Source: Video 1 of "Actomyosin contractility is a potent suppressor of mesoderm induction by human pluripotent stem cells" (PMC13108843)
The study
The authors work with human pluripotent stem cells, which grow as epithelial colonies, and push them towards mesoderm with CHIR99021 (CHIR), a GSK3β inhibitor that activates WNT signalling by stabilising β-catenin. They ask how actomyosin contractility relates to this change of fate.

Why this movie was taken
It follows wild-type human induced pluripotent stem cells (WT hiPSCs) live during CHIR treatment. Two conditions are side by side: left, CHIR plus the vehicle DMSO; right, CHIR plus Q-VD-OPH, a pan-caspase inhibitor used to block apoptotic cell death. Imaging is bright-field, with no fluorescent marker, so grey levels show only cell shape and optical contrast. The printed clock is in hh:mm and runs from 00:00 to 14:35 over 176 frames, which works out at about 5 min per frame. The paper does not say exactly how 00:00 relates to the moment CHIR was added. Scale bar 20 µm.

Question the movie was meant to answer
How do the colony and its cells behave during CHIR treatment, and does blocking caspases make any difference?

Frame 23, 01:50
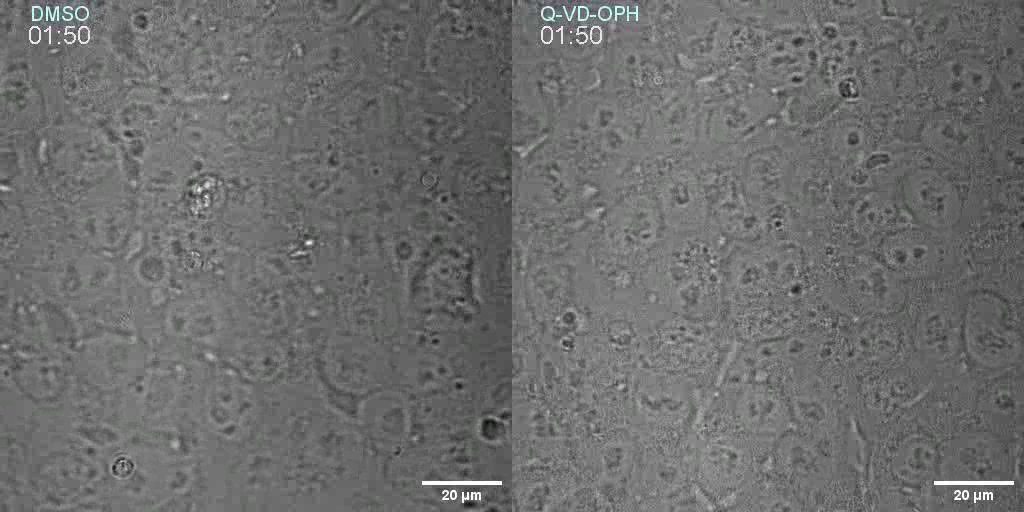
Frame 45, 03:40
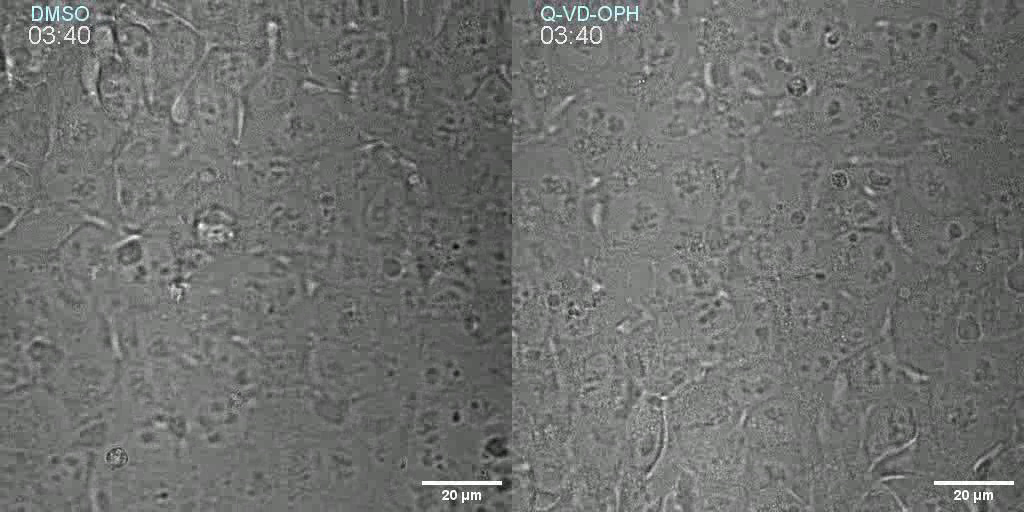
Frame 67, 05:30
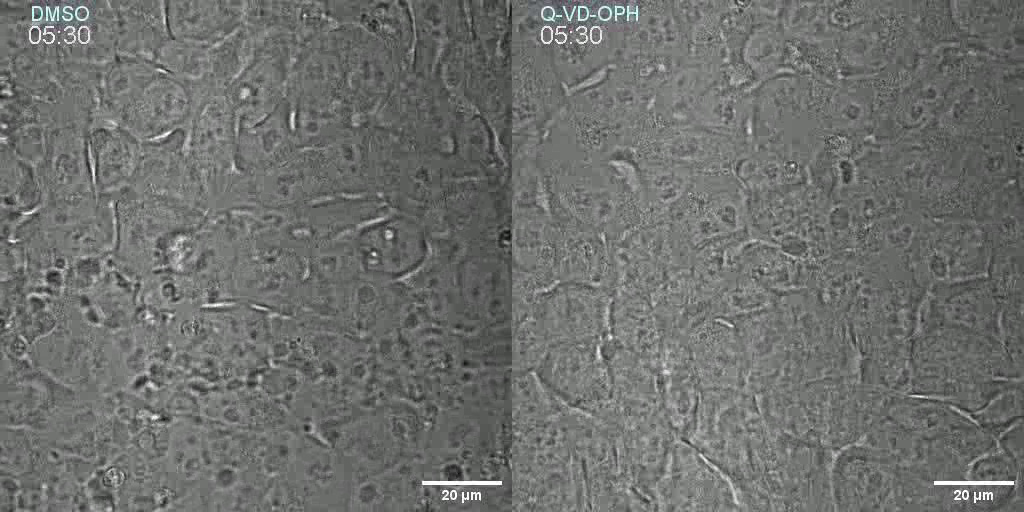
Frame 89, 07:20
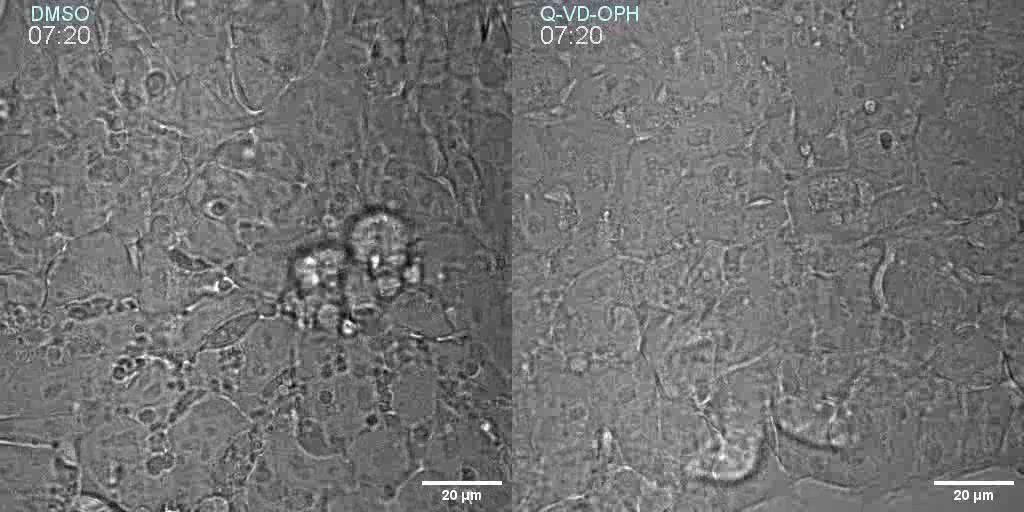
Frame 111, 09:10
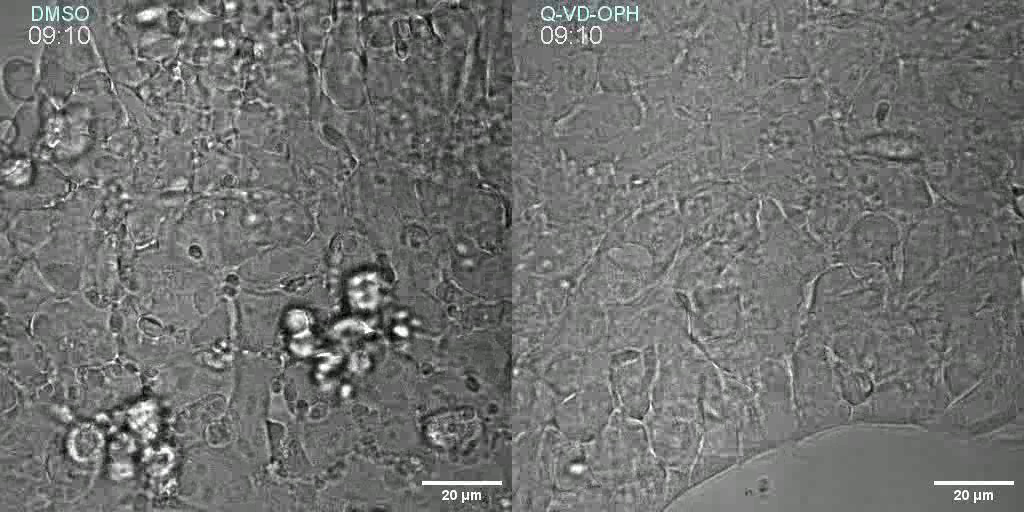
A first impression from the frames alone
Epithelial compaction, border remodelling and margin retraction start before visible apoptosis and continue when caspases are blocked. Seen: directional, graded movement and networks of raised borders develop in both sheets by about 03:40-05:30. The first DMSO cells round at about 05:45-06:35. The Q-VD-OPH sheet pulls back from bare substrate for hours with no fragmenting cell. Known: caspase-cleaved ROCK1 can drive contraction, so contraction could have been a result of death. Inference: in this movie the contractile phase is upstream of caspases or parallel to them, and tension may prime cells to die. Limits: one field per condition, no CHIR-free control, and no tension marker.

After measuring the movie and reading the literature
Stem-cell sheets pull in before obvious cell death
In the two filmed stem-cell sheets treated with a WNT-activating drug, cells slide inward and the sheet shrinks before any cell obviously rounds up to die, and the edge still pulls back when death enzymes are blocked, which is what the authors made this movie to test and report.

What cannot be tested comes first. This movie has one field per condition, no CHIR-free control, no caspase reporter and no tension marker. It can show that sheets shrink and when; it cannot show that CHIR causes it, that myosin tension does it, or that tension primes cells to die.

Within those limits the observation largely stands. I tracked patches of tissue, after checking that an imposed shrinkage was recovered and that a rigid shift gave zero, and removed points touching the printed labels. In 2 of 2 fields cells slide away from the later bare edge from the start, and faster by 03:40-05:30. Net shrinkage is about 7 %/h in both sheets in that window, outside a shuffled-position null. It can first be measured at about 02:45-03:40 in both. Stage drift does not explain this, as the panels move in opposite directions, each away from its own edge.

The first obvious rounding in the DMSO field is at 05:45-05:55, about two hours later. The order holds only for obvious rounding: a granular body that may be dead is there from frame 1, and dark vesicles gather from about 04:35. In the caspase-blocked field the edge enters at 06:15-06:30 and draws back for about eight hours. I saw no fragmenting cell in the roughly 40 frames inspected.

Some measurements went against the reading. Neither sheet shrinks at frames 12-34. A longer-lag analysis is inconclusive over the first 67 frames because few points survive. In the caspase-blocked sheet the half nearer the edge shows no net shrinkage at frames 45-69. DMSO shrinkage after frame 67 is uncertain.

Residual caspase activity is an unlikely driver: the paper's blots show essentially no cleaved PARP with CHIR and Q-VD. Those blots also show cleavage unchanged by ROCK or MLCK inhibition, which counts against tension simply priming death. The other two movies lack Q-VD-OPH and a free edge, and their cell areas show no steady trend.

The main finding belongs to the authors. They used this movie to ask whether retraction follows from death, and state that Q-VD-OPH did not prevent it, with Fig. S3 A shading the bare area in both conditions. A reviewer also mentions the contracting edges. PMC10244346 described colonies shrinking in the first 12 h of CHIR. What is left is the measured timing in two fields, so I score it low.

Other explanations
1. Contraction is driven by apoptosis, e.g. caspase-cleaved ROCK1 (about 5% as main driver). For: cleaved ROCK1 drives apoptotic contraction (abstracts of PMC8087448, PMC11139034); possible dead body in DMSO from frame 1. Against: the Q-VD-OPH sheet shrinks in the same time window.
2. Residual caspase activity under Q-VD-OPH (about 3%). For: no reporter in this movie. Against: cleaved PARP essentially absent at 48 h on the blots; no fragmentation seen.
3. Medium change (mTeSR1 to RPMI/B27 minus insulin), vehicle or imaging causes the retraction, not CHIR (about 15%). The movie cannot exclude it. Against: colony shrinkage in CHIR was also described independently, though the passages read there do not isolate CHIR from the medium either.
4. Stage drift or focus (under 5% as the whole account). Against: the two panels drift in opposite directions, each away from its own margin; divergence exceeds the shuffled-position null; rigid shift gives zero. Focus does affect border contrast and perhaps the frame 1-12 dip.
Rival 3 is compatible with caspase independence.

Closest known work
PMC13108843 (source paper, opened): same movie, same comparison, same conclusion on caspase independence. Left over: the time order before the first obvious deaths.
PMC10244346 (Cell Discov 2023, opened), nearest other paper: during 0-12 h of CHIR, PSC colonies "shrunk, becoming denser"; bright-field optical flow used to measure colony contraction velocity. Same early shrinkage; no caspase inhibition in the passages read. 
PMC8087448 and PMC11139034 (abstracts only): caspase-cleaved ROCK1 drives contraction in apoptotic cells; the rival mechanism, other systems.
Hookway et al. 2024 preprint and Fort et al. 2022, cited by the source: not found in my searches and not read.

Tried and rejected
Border contrast as compaction measure: confounded by focus and thickness. First pooled strain fit: included points touching label and scale bar, replaced (a check by). Three-frame lag: too few points, inconclusive over frames 1-67 in both sheets. Splitting the field in halves: too noisy in DMSO; in Q-VD-OPH no shrinkage in the half nearer the margin. Early dip at frames 1-12: coincides with a focus change, not counted. Margin mask: has holes, entry read by eye. Cell-profile areas in Videos 2 and 3: error-prone, no steady trend. Tension priming death: not tested here, paper's PARP data argue against it.

